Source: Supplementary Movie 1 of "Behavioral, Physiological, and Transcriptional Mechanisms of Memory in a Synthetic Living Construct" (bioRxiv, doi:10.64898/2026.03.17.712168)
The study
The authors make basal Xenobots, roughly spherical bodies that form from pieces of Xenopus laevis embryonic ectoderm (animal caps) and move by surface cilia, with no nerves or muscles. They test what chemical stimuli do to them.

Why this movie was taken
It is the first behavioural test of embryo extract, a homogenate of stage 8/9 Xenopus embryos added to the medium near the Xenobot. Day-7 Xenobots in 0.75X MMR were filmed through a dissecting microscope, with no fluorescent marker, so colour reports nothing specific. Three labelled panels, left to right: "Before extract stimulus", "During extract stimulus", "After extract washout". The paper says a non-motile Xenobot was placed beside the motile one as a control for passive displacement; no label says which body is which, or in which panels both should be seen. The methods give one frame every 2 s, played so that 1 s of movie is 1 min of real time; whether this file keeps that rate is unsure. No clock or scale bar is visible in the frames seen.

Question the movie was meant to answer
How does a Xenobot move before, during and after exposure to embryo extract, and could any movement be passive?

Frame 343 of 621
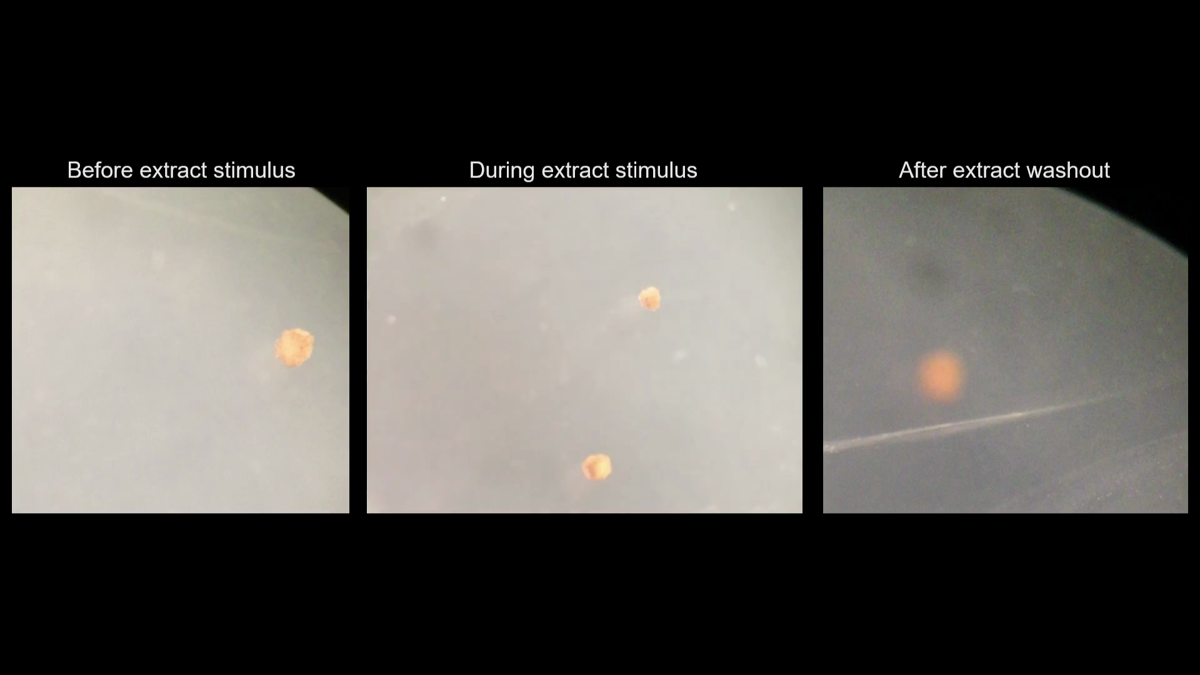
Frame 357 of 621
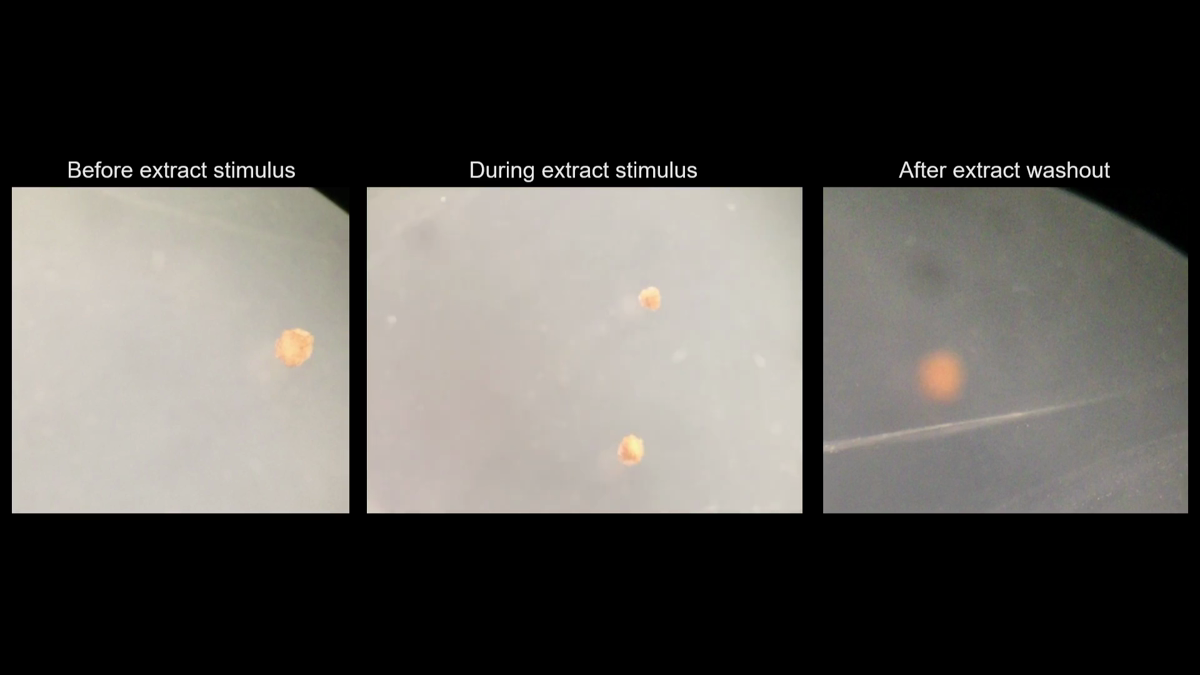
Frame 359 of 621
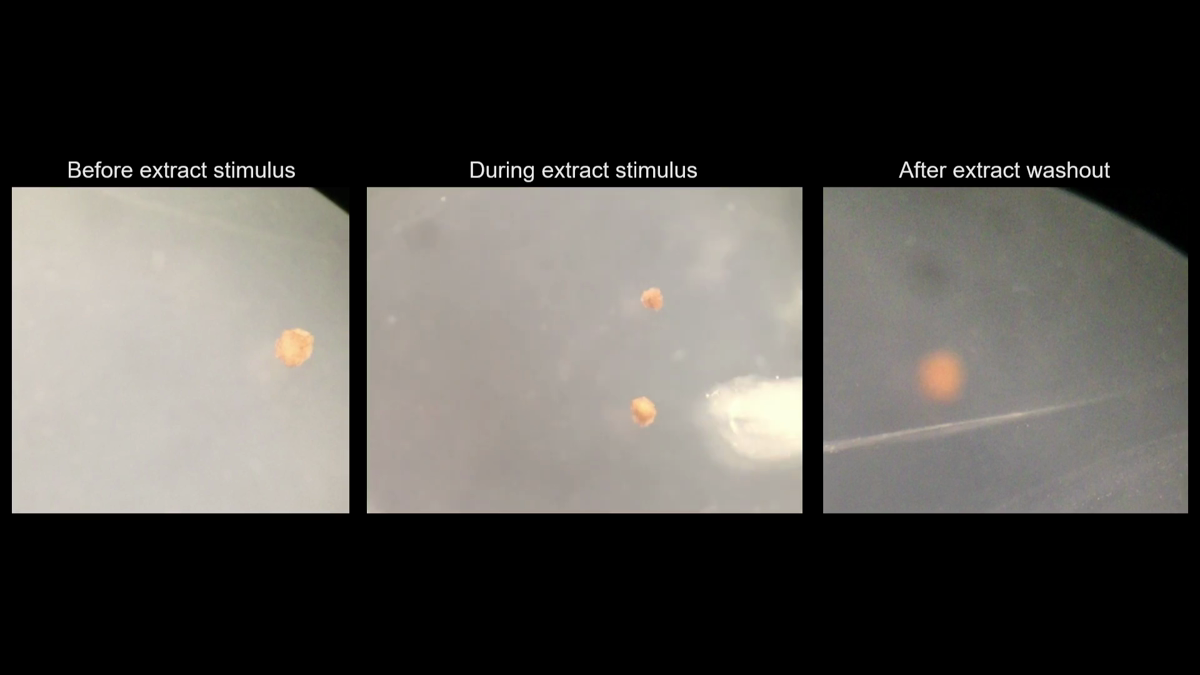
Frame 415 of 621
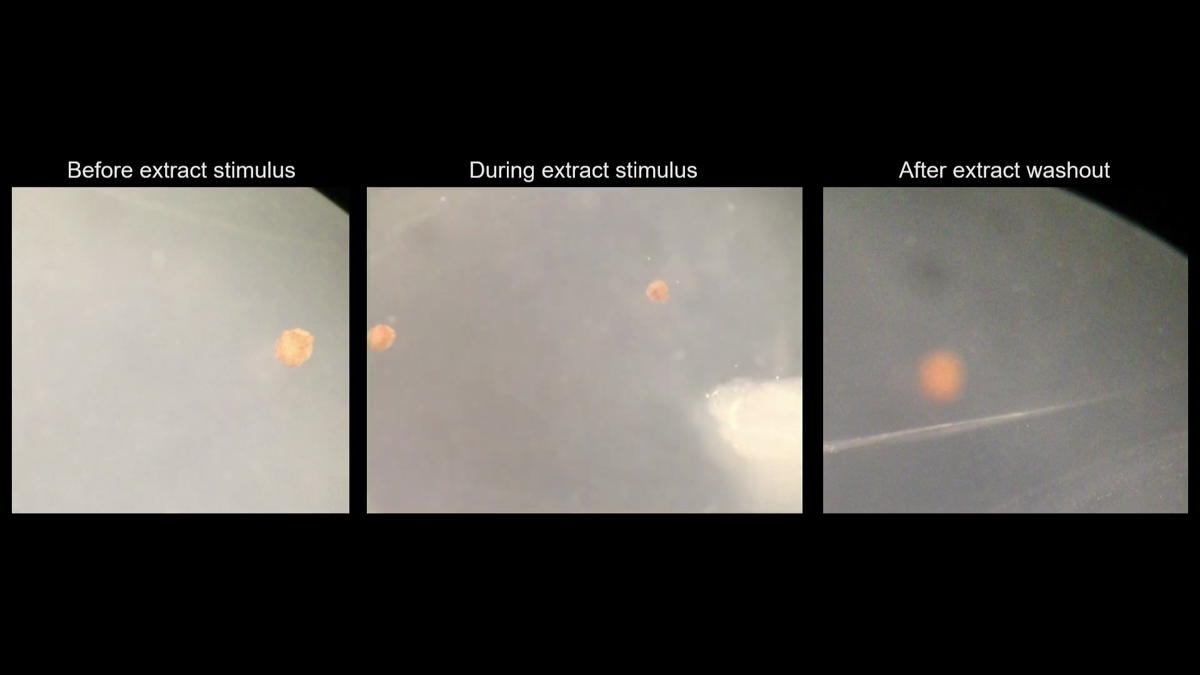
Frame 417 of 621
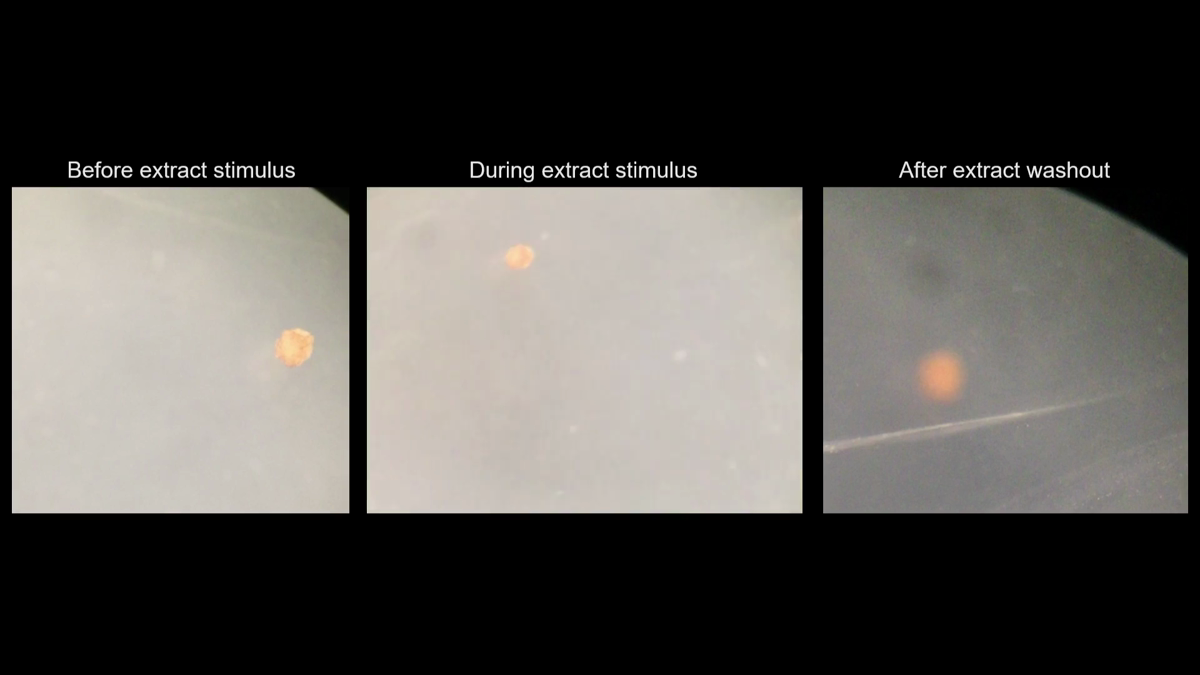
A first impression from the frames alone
Turning weakens while swimming speeds up after extract: a change in path shape, not just in pace. Seen: before delivery the body turns roughly 4 degrees per frame. After delivery it turns only about 90 degrees between 359 and 415 and about 50 degrees in the next run (under 2 degrees per frame), while pace roughly doubles. It then tightens again to about 4 degrees per frame. Established: at low Reynolds number, scaling all ciliary thrust equally, or changing the frame rate, changes pace and turn rate together and leaves path shape unchanged. Inference: the extract period involves a redistribution of thrust over the epithelium, or a change in floor contact or tilt, rather than uniformly faster beating. Receptor-driven effects on only some multiciliated cells, or on one flank, could do this. One run, no sham, so causation is open.

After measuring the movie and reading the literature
Xenobot swims faster and straighter near embryo extract
In one filmed run, a ciliated Xenobot swam about twice as fast and turned about four times less per frame after embryo extract was put beside it, then returned to tight circling before the clip ended; the source paper already reports and draws this switch, and this clip alone cannot show that the extract caused it.

What is missing comes first. The clip shows one run with no sham delivery, and thrust, ciliary beat and height were never recorded in this body. Cause and mechanism are therefore untested here.

A basal Xenobot is a ball of frog skin driven by cilia. If all cilia pushed harder by the same factor, it would trace the same path faster; a path that changes shape needs something else. In 1 of 1 run the shape did change. Just before delivery the body moved at 2.84 px/frame and turned 5.0 degrees per frame, a circle about one body diameter in radius. By frames 383-415 it moved at 5.75 px/frame and turned 1.2 degrees, a radius of ten diameters; by 459-473 it was circling tightly again. Rotation of its surface pattern fell about two-fold and recovered, and the same method recovered known circling in the 'Before' panel. The non-motile neighbour neither rotated nor moved more than 9 px, and subtracting its drift left the result almost unchanged. Passive carrying is thus unlikely.

Three measurements go against a strong reading. The moving baseline is 14 frames, and the 'Before' panel turns the other way at another magnification. The washout clip, without extract, also shows a weaker tendency to turn less when faster, though its turning per body length stays at 19-53 degrees against 6-8 in the extract runs. And in Supplementary Movie 2, with distant extract, speed and turn rate rise together with path shape constant, starting before extract is labelled. Straightening was thus seen in 1 of 2 bodies I could track under extract.

The finding is already in the preprint. It reports rotation turning into arc/linear motion (N=3), draws this run in Figure 1A-C, and attributes changed trajectory to reoriented thrusts in Figure 3 and Movie 15, from another body. Its arcers have a single major thrust. The first reader's thrust redistribution is therefore the authors' own explanation, plausible for this body but inferred.

The nearest published result, PMC12015265, opened, reports the same switch with higher peak velocity under vibration, n=7. A passive neighbour rules out being pushed, not an active response to disturbance, so I put extract chemistry at only about 50% as trigger. What remains as new is a curvature measurement in one run and its contrast with Movie 2: rotations per minute would score the Movie 1 response as a decrease. The deciding test is sham or heat-treated delivery at matched distance, scoring curvature and speed separately, with side-view imaging.

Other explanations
1. Mechanical trigger from delivery or handling, about 30%. For: PMC12015265 reports rotational to linear/arcing motion with higher peak velocity under 300 Hz vibration, n=7, reversing afterwards; no sham here, and the jump at 357/359 hides the delivery itself. Against: the wide arc persists at 421-439, but the dish may also have been moved at 415-421. A passive neighbour cannot test an active response.
2. Lift-off, tilt or altered floor contact, about 25%, and compatible with the best reading (not an exclusive share). For: body turning slower than the path before delivery suggests tilt or roll; no side view. Against: apparent body size hardly changes (28.6 to 27.3 px).
3. Passive drift on extract flow, under 5%. Against: neighbour drift 9 px against 269 px, cosine -0.30, no neighbour rotation, little change on subtraction. Flow differing with height or place is untested.
4. Uniform ciliary speed-up or frame-rate change, under 5% as sole cause in this run: turn and speed move oppositely. It does fit Movie 2.
5. Spontaneous gait switch, about 10%. For: 'After' shows a weaker relation of the same sign. Against: 0 of 2 extract-free clips hold a run this straight over 4 body diameters; circular/linear conversion in Xenobots is cited as 0.5% and 1.6%.
6. Tracking or splice artefact, about 2%; jumps excluded.

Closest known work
Nearest: the source preprint 10.64898/2026.03.17.712168 (opened, passages): same run, same switch, same proposed thrust redistribution. Left as new: only the numbers for curvature, body rotation and drift in this 1 run, and the contrast with Movie 2.
PMC12015265 (opened, passages): day-7 basal Xenobots go from rotational to linear/arcing motion with higher peak velocity under 300 Hz vibration, n=7, and return; different stimulus, same switch.
PMC10811512 (opened, passages): Anthrobot gaits; cites rare circular/linear conversion in Xenobots; no chemical stimulus.
PMC8187229 (opened, passages): simulated ciliated spheres; spin and path curvature need not be coupled and depend on metachronal pattern.
PMC5531833, PMC7017327 (listing only): nerve-driven ciliary coordination in larvae; Xenobots lack nerves.

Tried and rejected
Drift as cause: rejected by body rotation, neighbour rotation and drift subtraction. Splices at 357/359, 415-421, 455-459 excluded. 'Before' clip as direct baseline: rejected, opposite turning and magnification. Movie 2 as replication: rejected; turn rate was already climbing from about frame 170-190 (17.4 to 20.0 deg/frame by 295, label near 300); slope 1.6 per 100 frames before, 2.3 in 300-450, 1.6 after. Movie 13 segmentation gave no usable path. First body-rotation script failed on array size and was rewritten. The 'After' speed-turn correlation of -0.70 was partly caused by jump steps; -0.34 remains after removing them, which weakens but does not remove this point against specificity. 'After' values past frame 611 include a false 128 px jump and were not used.

